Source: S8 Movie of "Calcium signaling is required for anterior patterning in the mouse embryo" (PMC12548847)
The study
The authors use mice carrying a genetically encoded calcium reporter in all cells to film calcium in live, freshly dissected embryos from E0.5 to E5.5, and test what calcium signalling does at E5.5.

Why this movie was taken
It is the late blastocyst-stage part of the stage series. The frames and caption say E4.75; the main text calls this stage E4.5. The embryo is GCaMP6f crossed with mT/mG, untreated, in culture medium on a confocal microscope (a single optical section, according to the matching figure). Left panel: membrane-tdTomato (cell outlines, greyish white) merged with GCaMP6f. Right panel: GCaMP6f alone. GCaMP6f brightens when calcium rises; its colours appear to run from dark purple (low) to yellow-white (high), though no colour key is shown. The paper distinguishes trophectoderm, primitive endoderm and epiblast at this stage; the frames do not label them. One frame every 5 s, 120 frames, clock 0 to 595 s. Scale bar 25 µm.

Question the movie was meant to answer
How is the calcium signal distributed across the embryo at this stage, and does it change over about 10 min?

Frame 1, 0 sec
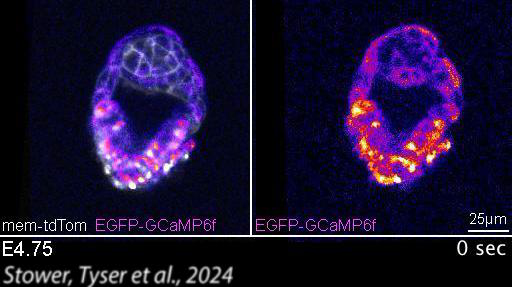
This is a late mouse blastocyst, just hatched or about to implant, with three tissues around a fluid-filled cavity. None is labelled, so I assign them by position. The compact cluster of cells with strong membrane-tdTomato outlines is probably the epiblast, the future fetus. The thin layer between it and the cavity is probably primitive endoderm, and the outer epithelium is trophectoderm: polar over the cluster, mural around the cavity. Trophectoderm pumps ions and water to keep the cavity inflated, and its mural cells usually begin the transition to invasive giant cells around now.

Cytosolic calcium is normally held low by pumps, and release from the ER or entry across the plasma membrane raises it for seconds to minutes. Filming every 5 s tests whether any tissue fires such transients.

At the start, GCaMP6f is strongly polarised: dim in the epiblast, moderate in polar trophectoderm and some cells at the cavity face, and brightest in the thick mural wall opposite the epiblast. Much of that mural signal is granular, and some granules look white in the merge, so they may also carry tdTomato. Lysosomes, endocytic vesicles or autofluorescence could contribute, so brightness here need not mean high cytosolic calcium. One frame cannot separate resting calcium from reporter level; changes over time will help.

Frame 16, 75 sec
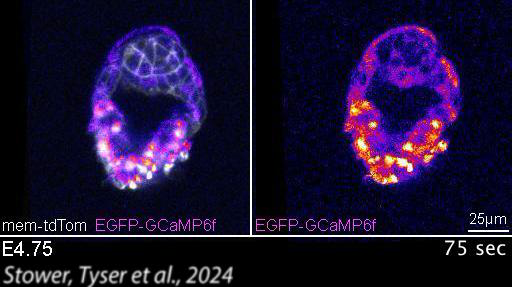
No tissue fires a clear calcium transient in these 75 s. The epiblast stays dim, polar trophectoderm and the cavity-facing cells hold their moderate level, and the mural wall stays brightest, so the polarity looks like a sustained state. A spike shorter than the 5 s sampling, or outside this section, could be missed.

The mural trophectoderm is nevertheless active. Its bright granules shift and regroup: an arc near the abembryonic tip resolves into separate clumps by about 40 s, and a patch in one side wall brightens from about 25 s and stays bright. That patch also whitens in the merge, so tdTomato probably rises there too, which favours membrane-rich vesicles moving or entering the section over a local calcium rise. Mural cells also push out small pointed protrusions, one on the side wall and a finer one near the tip, both visible from about 25 s. These are probably actin-driven; in culture, mural trophoblast becomes motile and invasive, though blebbing or slight tilting of the embryo could look similar.

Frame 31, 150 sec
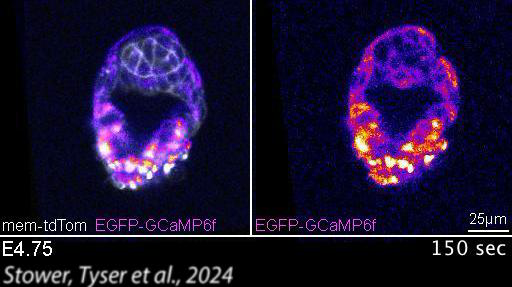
The embryo still fires no clear calcium transient. The epiblast stays dim, polar trophectoderm and the cavity-facing cells stay moderate, and mural trophectoderm stays brightest, so the polarity has now held for 150 s.

Mural brightness redistributes rather than rising together. Around 100 to 110 s, a patch low in one side wall broadens and stays bright, while a granule nearer the cavity fades. Higher in that wall, the bright patch thins into an arc around a dimmer centre, perhaps cytoplasm around a nucleus, since GCaMP6f is largely excluded from nuclei. Over the same interval the epiblast's membrane-tdTomato outlines change too, and small puncta appear in the wall beside it. Changes in several tissues together suggest slight tilting or drift through the section, though vesicle movement or a local calcium rise could still contribute.

The side-wall protrusion seen earlier has flattened by 150 s. It may have retracted, but tilt is now a stronger alternative to the actin-driven motility I favoured.

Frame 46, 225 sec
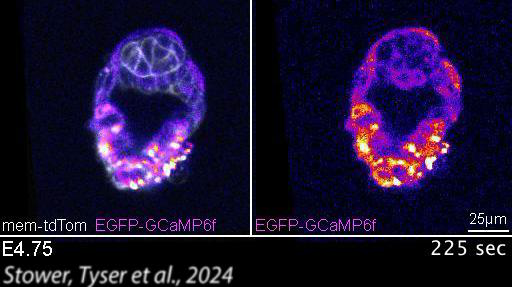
No tissue fires a clear calcium transient up to 225 s. Epiblast stays dim, polar trophectoderm and the cavity-facing cells moderate, and mural trophectoderm brightest.

The mural change is again a rearrangement, and most of it falls between 160 and 175 s. At the abembryonic tip, a row of bright granules breaks up into smaller ones, leaving signal around a dim centre that persists to 225 s. The centre could be a nucleus, as in the side wall, or a vacuole. At the outer edge of the opposite wall, a compact granule opens into a small hollow loop, perhaps a vesicle or several granules side by side. A calcium rise would more likely brighten a cell's cytoplasm and then fade.

In the same step, a faint round body about 10 µm across, outlined by membrane-tdTomato and nearly empty of GCaMP6f, becomes clear just outside the mural wall near the tip and stays to 225 s. It is probably a membrane bleb or cell remnant brought into the section.

The first side wall's pointed protrusion returns faintly from about 165 s and clearly by 200 s, so the section is probably moving through a persistent structure, though renewed actin-driven extension remains possible.

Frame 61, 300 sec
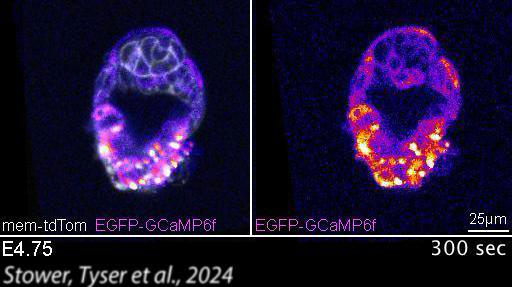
Half of the recording has now passed without a clear calcium transient. GCaMP6f still steps up from dim epiblast, through moderate polar trophectoderm and cavity-facing cells, to bright mural trophectoderm. Whether that reflects resting calcium, reporter level or granule content remains open.

Two small shifts interrupt an otherwise steady interval, and they fall in different tissues. At 225 to 235 s the epiblast's membrane-tdTomato outlines change slightly and the side-wall protrusion fades, to return faintly near 250 s and be gone by 285 s. Coming and going like this suggests a fixed structure crossing the section more than cycles of actin-driven growth. At 275 to 295 s the mural wall rearranges while the epiblast barely changes: granules and brighter cytoplasm replace much of the signal around the tip's dim centre, the large outer granule cluster beside it shrinks, the small loop becomes less distinct, and faint GCaMP6f material appears just outside. Tilt that moves the tip more than the epiblast could do this, but with the epiblast still, vesicle movement within mural cells is also possible here.

The round membrane-tdTomato-outlined body outside the tip persists throughout, so it is not a brief bleb that extends and retracts within a minute or two.

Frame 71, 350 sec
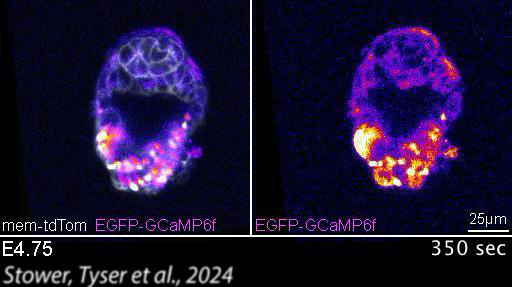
A mural trophectoderm patch in one side wall becomes the strongest candidate so far for a local calcium rise. Its GCaMP6f is steady to 325 s, starts to rise at 330 s and jumps by 340 s; by 350 s its near-maximal area has grown about fourfold and fades smoothly toward the cavity. That looks more like bright cytoplasm than separate granules. However, the signal around the dim centre just above is lost in the same step, leaving a faint membrane-tdTomato outline. Granules also regroup at the tip and line up along the opposite wall, and epiblast outlines change sharply at 335 to 350 s. This is the largest change so far in both epiblast and mural wall, and it hits both together, which favours the section moving into a brighter cell; a signal that decays in place would support calcium.

Outside the opposite wall, a compact GCaMP6f-positive body becomes bright at 340 s where only faint material lay before, probably a bleb, protrusion or cell fragment. The rounder, membrane-tdTomato-outlined body nearer the tip is still there and has almost no GCaMP6f, so the two are different structures. Epiblast stays dim.

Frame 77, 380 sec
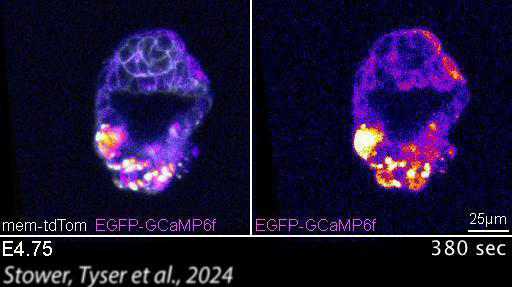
The bright mural cell in the side wall does not behave like a short calcium transient. Instead of decaying, its near-maximal area keeps growing to about 370 s, then holds in a compact, rounded, cell-sized patch with a sharper edge toward the cavity. A different cell entering the section explains this most simply, but a sustained calcium rise, as in a stressed or dying cell, remains possible, and a modest decline could be hidden near the top of the display range.

Between 350 and 355 s the section apparently shifts again, with the largest epiblast change so far. The opposite wall loses its cavity-side granule and bows outward, the cavity outline widens, and the membrane-tdTomato-outlined body outside the tip is lost. Drift is likelier than fluid pumping within 5 s.

The regional pattern changes with it. Polar trophectoderm along one upper flank becomes a broader, brighter strip between 350 and 375 s, while the other flank dims slightly. The opposite mural wall has lost about a third of its displayed signal since 300 s and is now close to the brighter flank. Mural trophectoderm is therefore brightest only at the tip and in the one bright cell.

The body outside the opposite wall shrinks and fades, and small GCaMP6f puncta appear nearby from about 360 s. Epiblast stays dim.

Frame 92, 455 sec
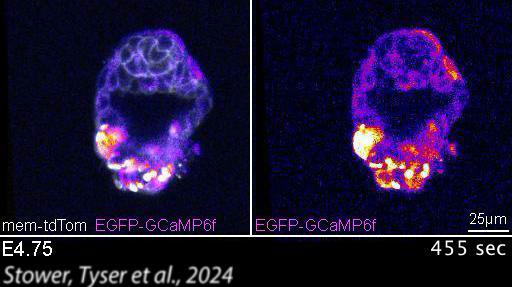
The embryo is quiet again, with no clear calcium transient in any tissue. The mural granules keep nearly the same arrangement from 380 to 455 s, and the epiblast's membrane-tdTomato outlines change only slightly, mostly at the end.

The bright mural cell in the side wall has now stayed bright for about 115 s, and its near-maximal area is essentially unchanged. In ATP-stimulated cultured cells, GCaMP6f transients fall by half in about 9 s (PMC5138832), so a single brief transient is ruled out. High reporter content, autofluorescence or sustained calcium in a stressed cell remain possible.

Two small structures at the opposite wall change in opposite directions. A tiny punctum on the wall's outer edge brightens at about 405 s and is nearly gone by 455 s; it is whitish in the merge although its GCaMP6f is not saturated, so it probably carries tdTomato too and is membrane-rich, perhaps a protrusion tip or shed vesicle. The GCaMP6f-positive body outside the wall dims when the punctum appears and brightens as it goes. The bright flank strip narrows over the last 15 s as well. Such exchange suggests the section wobbling between neighbouring planes, and the body's earlier fading was not a disappearance.

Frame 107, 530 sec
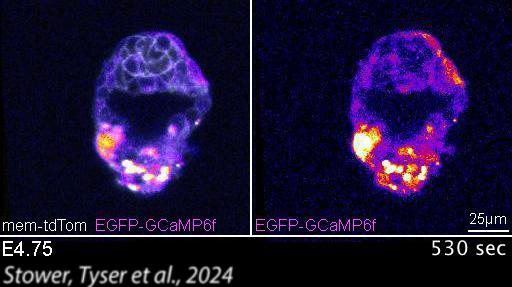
The embryo still fires no clear calcium transient. Epiblast stays dim and the tip and the bright mural cell stay brightest, but the opposite mural wall is now no brighter than polar trophectoderm along the brighter upper flank.

That flank strip gives the clearest example of a change that undoes itself. It shrinks by about a fifth between 450 and 460 s and is restored by 480 s, without spread to neighbours. At the same time the epiblast's membrane-tdTomato outlines shift away from their earlier pattern and largely return by 475 s, the tiny punctum on the opposite wall's outer edge reappears at 470 s, and the body outside that wall brightens to about 460 s and fades again. Distant tissues leaving and returning together within about 25 s fits the section moving out and back; a calcium event would not reshape cell outlines.

The mural wall then changes little until about 515 s. By 530 s the lowest tip granule has dimmed, the others gather into a compact clump, and epiblast outlines form a different set of profiles, so the section has probably shifted again. The bright mural cell's near-maximal area falls by about a fifth in that same step, so this is weak evidence for falling calcium.

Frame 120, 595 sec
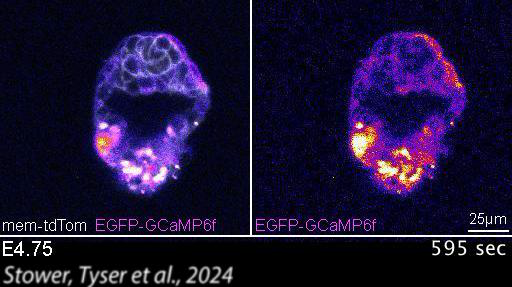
The embryo ends the recording without a clear calcium transient in any tissue. Epiblast has stayed dim for all 595 s, and the abembryonic tip has stayed bright. The rest of the gradient has not held: the opposite mural wall now matches polar trophectoderm along the brighter flank, and the upper part of the first side wall is dimmer than it. For this embryo and section, the answer is a persistent low epiblast and high tip without visible spikes or waves, although 5 s sampling could miss faster events.

The bright mural cell in the side wall loses another third of its near-maximal area between 530 and 550 s, while a round granule becomes distinct at its upper edge. Both then persist with little further change. A slow fall in calcium could dim the cell, but would not by itself produce the granule. At the tip, the lowest granule is nearly gone by 540 s and one nearer the cavity is bright by 550 s, so continued section drift is likelier. After about 555 s the whole pattern is steady.

Strong mural signal could still reflect resting calcium, reporter level or autofluorescent vesicles. A calcium-insensitive GFP control, or calcium chelation, would help separate them.

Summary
A late blastocyst keeps cytosolic calcium low with pumps and raises it through ER release or entry from outside. This embryo had three regions, assigned by position: epiblast, probable primitive endoderm facing the cavity, and trophectoderm. GCaMP6f was dim in epiblast throughout, intermediate in polar trophectoderm and cavity-facing cells, and brightest in granular mural trophectoderm until about 335 s. After that only the abembryonic tip and one side-wall cell stayed brightest. No tissue showed a clear transient or wave.

Mural granules regrouped mainly at about 100–110, 160–175, 275–295 and 335–355 s, and again after 515 s. Epiblast outlines changed in several of the same steps, most at 335–355 s, but hardly at 160–175 or 275–295 s. At 450–475 s epiblast outlines, a flank strip, a punctum and an outside body changed and returned together. The section therefore probably crossed different parts of a moving embryo; in the steps confined to the mural wall, vesicle movement could contribute. One side-wall cell brightened from 330 s, held from about 370 to 515 s, and lost about half its near-maximal area by 550 s. The opposite wall lost about a third of its signal, mostly at 345–370 s. These look more like changes of plane than calcium events, but one section cannot prove it.

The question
GCaMP6f was unevenly distributed. At 0, 150 and 300 s mural trophectoderm was about twice as bright on the display as polar trophectoderm and cavity-facing cells, and epiblast was dimmest. By 380 s, and still at the end, the opposite mural wall was close to the brighter polar flank. The lasting features are a dim epiblast and a bright tip; the brightness of the mural side walls depends on the plane. Nothing spiked or spread.

The movie answers clearly where the reporter signal lies in this section, and only partly whether calcium changes. Filming at the same interval does show single cells flashing and fading within about 10 to 20 s in this paper's E5.5 movie (S9), so similar events should have been visible here in unsaturated tissue. Faster events could be missed, drift confuses slow ones, and saturation hides changes in the brightest cells. Nor can brightness alone separate calcium from reporter level or autofluorescence, and this is one embryo.

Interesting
1. Mural trophectoderm holds bright granules that persist while regrouping. They could be lysosomes or phagocytic vesicles: in vivo, mural trophectoderm raises phagosome genes from E4.0 and lysosome genes transiently at E4.0 (PMC9425295). They could also be autofluorescent. Their presence is clear; their identity is a guess. Imaging reporter-free littermates and staining with LysoTracker or for LAMP1 would help.

2. One mural side-wall cell stays bright from about 340 s to the end. It could be stressed or dying, rich in reporter, or simply newly in plane, which I favour because the epiblast shifts in the same step. Fast z-stacks with a viability dye and a calcium-insensitive reference in the cytoplasm would distinguish these.

3. Trophectoderm along one upper flank is brighter than along the other, and the difference widens at 350–375 s as the section shifts. This could reflect a local difference in calcium, or a thin epithelium cut more obliquely on that side. I am fairly sure of the asymmetry in this section, but its dependence on the plane makes oblique cutting a serious possibility. Ratiometric imaging in 3D across several embryos, followed by chelation with BAPTA-AM, would test whether it is real and calcium-dependent.

